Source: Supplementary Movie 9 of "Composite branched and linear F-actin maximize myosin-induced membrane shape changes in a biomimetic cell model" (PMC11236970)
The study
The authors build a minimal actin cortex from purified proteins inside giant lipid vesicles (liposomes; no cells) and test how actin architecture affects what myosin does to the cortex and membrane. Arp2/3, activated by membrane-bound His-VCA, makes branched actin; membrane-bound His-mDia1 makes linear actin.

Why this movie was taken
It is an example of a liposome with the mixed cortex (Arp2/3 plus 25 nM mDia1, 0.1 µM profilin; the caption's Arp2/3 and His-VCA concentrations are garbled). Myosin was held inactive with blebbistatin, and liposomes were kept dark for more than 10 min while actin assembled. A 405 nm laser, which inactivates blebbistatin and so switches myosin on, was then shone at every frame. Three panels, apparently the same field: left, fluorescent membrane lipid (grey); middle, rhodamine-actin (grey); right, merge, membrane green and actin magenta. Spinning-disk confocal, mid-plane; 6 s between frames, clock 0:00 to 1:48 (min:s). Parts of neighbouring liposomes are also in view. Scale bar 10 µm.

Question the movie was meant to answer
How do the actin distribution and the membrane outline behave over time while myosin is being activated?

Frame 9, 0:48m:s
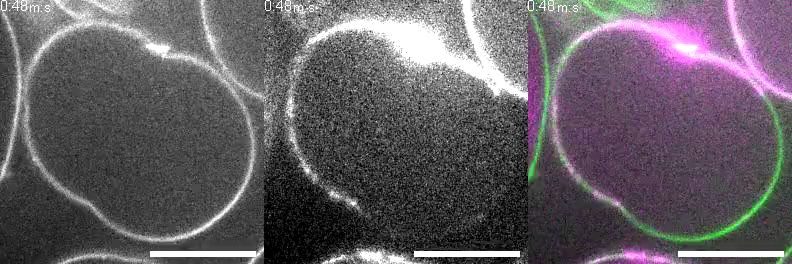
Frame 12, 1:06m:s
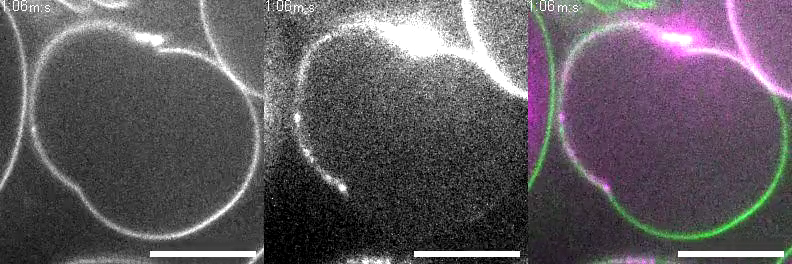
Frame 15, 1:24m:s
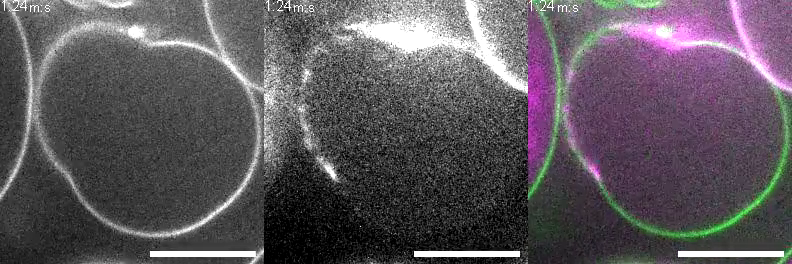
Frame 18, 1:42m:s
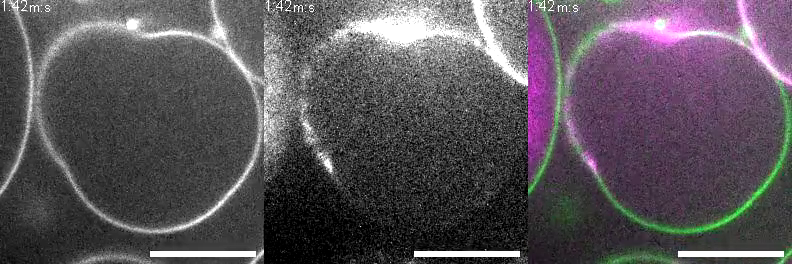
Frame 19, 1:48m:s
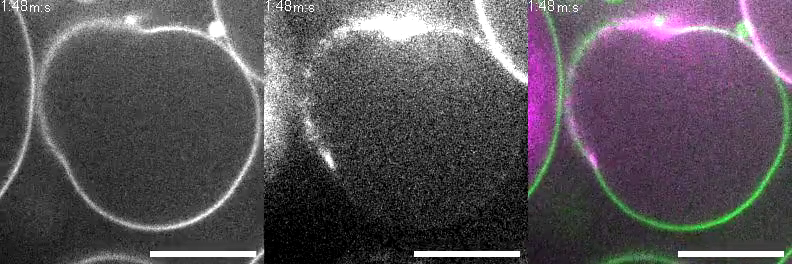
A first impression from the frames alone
A second break beside the clump may act as a natural cut that ends long-range pulling. Seen: between about 1:18 and 1:24 the cortex next to the clump becomes faint and broken, leaving a tapered tail on the clump. Around the same time edge retraction slows, patches almost stop, and both the neck and the clump indentation become shallower. Inference: the network fails twice, first far from the clump and then near it, and the second failure uncouples the clump from the remnant so the outline rounds up. This would make loss of connectivity, not loss of myosin activity, the reason contraction stops. The exact order within 1:06-1:24 is not resolved, and the membrane there also blurs.

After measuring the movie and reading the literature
Late actin gap coincides with, doesn't explain, arrest
In one artificial vesicle the actin layer beside a contracted clump thins almost to nothing at about the time contraction slows, but the gap then narrows instead of springing open and another vesicle slows without such a gap, so there is no good evidence that this break is what stops the pulling.

Myosin location and 3D continuity, which the causal claim needs, cannot be tested in this single-plane movie, and the key sequence occurs once, in one liposome.

A cortical remnant at lower left and an actin clump at the top contract after myosin is switched on. The reader proposed that the cortex between them breaks late and that this ends the pulling.

The thinning is real in the imaged plane. The weakest flank point falls from 58 grey levels at 1:06 to 31 at 1:12 and 11 at 1:36, near bare membrane (-4 ± 5-8), while lumen actin fades about 10%. Normalised to membrane it reaches 0.25, then 0.34-0.53, still above bare membrane, and the membrane there is twice as blurred as elsewhere. I accept deep thinning, not a proven cut. It starts slightly earlier than stated.

The free edge slows from 7.4 to 1.7 µm/min at about 86 s, more abruptly than an exponential. The neck shallows; the clump indentation does so only in the last two frames. Thinning, slowing and neck relaxation lie within two or three 6-s frames and cannot be ordered.

The causal step is not supported. A cut under tension should recoil, yet from 1:24 to 1:48 the gap narrows by about 2 µm in 300 of 300 re-tracking runs. The remnant edge still approaches the clump dip at 5 µm/min. Friction could hide recoil, so this does not exclude a cut. I first inferred that the remnant was contracting onto its own middle; re-tracking shows that patch tracks before 1:12 are too ambiguous, and I withdraw it. Hauling by the clump before 1:12 therefore remains possible.

None of three other mixed-cortex movies repeats the sequence. In Movie 8, the only other flow movie, most patches slow while the flank minimum stays at 0.68-0.82 of its median, against 0.17 at the lowest here. In Movie 7 a hole grows to over 20 µm yet features keep moving and reverse, partly perhaps by rotation. Movie 6 shows no break.

Slowing at this time is ordinary: average strain of mixed liposomes levels off at about 70-75 s (Fig. 2k, n=26). The authors attribute cessation to contraction spots without turnover or to energy balance and show several asters per liposome in other examples. My preferred, but inferred, account is that run-down, with the gap a by-product. Supplementary Fig. 4 shows this liposome without remarking on the gap. Rupture of a reconstituted cortex in several places is published (PMC3996625). What remains new is a single coincidence.

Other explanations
1. Reader's cut: loss of connection ends long-range pulling (about 18%). For: thinning (1:06-1:24) and slowing (82-86 s) coincide within 2-3 frames; slowing is abrupt; dip movement slows a little, 4.3 to 3.0 µm/min; if the remnant was hauled by the clump (not excluded by re-tracking), a cut would slow it. Against: gap narrows, no recoil (300 of 300 runs); remnant still approaches the clump dip at 5 µm/min; Movie 8 slows without a gap (1 of 1 other flow movie). Friction or membrane anchoring could mask recoil.
2. Focus/out-of-plane: actin bridge continues above or below the plane (about 17% as main cause). For: flank FWHM 0.9 v 0.45 µm; partial refilling at 1:42-1:48. Against: deficit survives membrane normalisation; lower outline stays sharp.
3. Force balance with membrane, fading motor activity or photodamage, gap incidental (about 9%). Authors discount photodamage and ATP loss on indirect evidence; untested here.
4. Pure bleaching (<1%): lumen falls about 10%.

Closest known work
Nearest: PMC3996625 (Abu Shah and Keren 2014; opened, passages): droplet cortices "began to rupture, often in more than one place", leaving gaps, with connectivity required for symmetry breaking. Same: multiple ruptures under myosin tension. Differs: extract with turnover, emulsion interface; no claim that a later rupture stops contraction. Left as new: only the coincidence of a late gap with slowing in one liposome.
PMC11236970 (source; opened): same movie; arrest and multiple spots, not this gap.
PMC12139798 (2025 preprint; opened, passages): liposomes with controlled coupling and connectivity; cortex rupture or detachment starts blebs, not arrest.
PMC10043271 (opened, passages): same lab's liposome cortex; membrane pore opening, not a cortex gap.
PMC7349012 (opened at search terms only, nothing relevant found): flows in droplet cortices.
PMC5584170 (abstract only): without polymerisation, yeast rings form about 1-µm-spaced clusters instead of contracting fully.

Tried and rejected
My own stronger claim, that remnant patches converge on the remnant's middle before the gap, was tested by 300 noise/setting re-tracks and forward tracking and withdrawn: P4 at 0:36 spans 15.8-27.6 µm. The claim that patch spacing stops at 82 s (P2-P4) was withdrawn too: rates overlap zero on re-tracking. Tail position before 1:12 is also unreliable (8.8-27.6 µm at 1:06), so only 1:12 onward is used. Windowed cross-correlation was unstable at 12-s lag, often hitting ±12 µm/min. Right-hand actin edge dropped: merges with the neighbour's cortex from about 0:48. Fixed-window flank ratio dropped: gap moves, so it reads 0.41 at 1:18 and 1.35 at 1:48. Single-exponential slowing fits worse than a broken line. Movie 7/8 peak tracks sometimes merge and some Movie 8 patches slow little; only trends used.

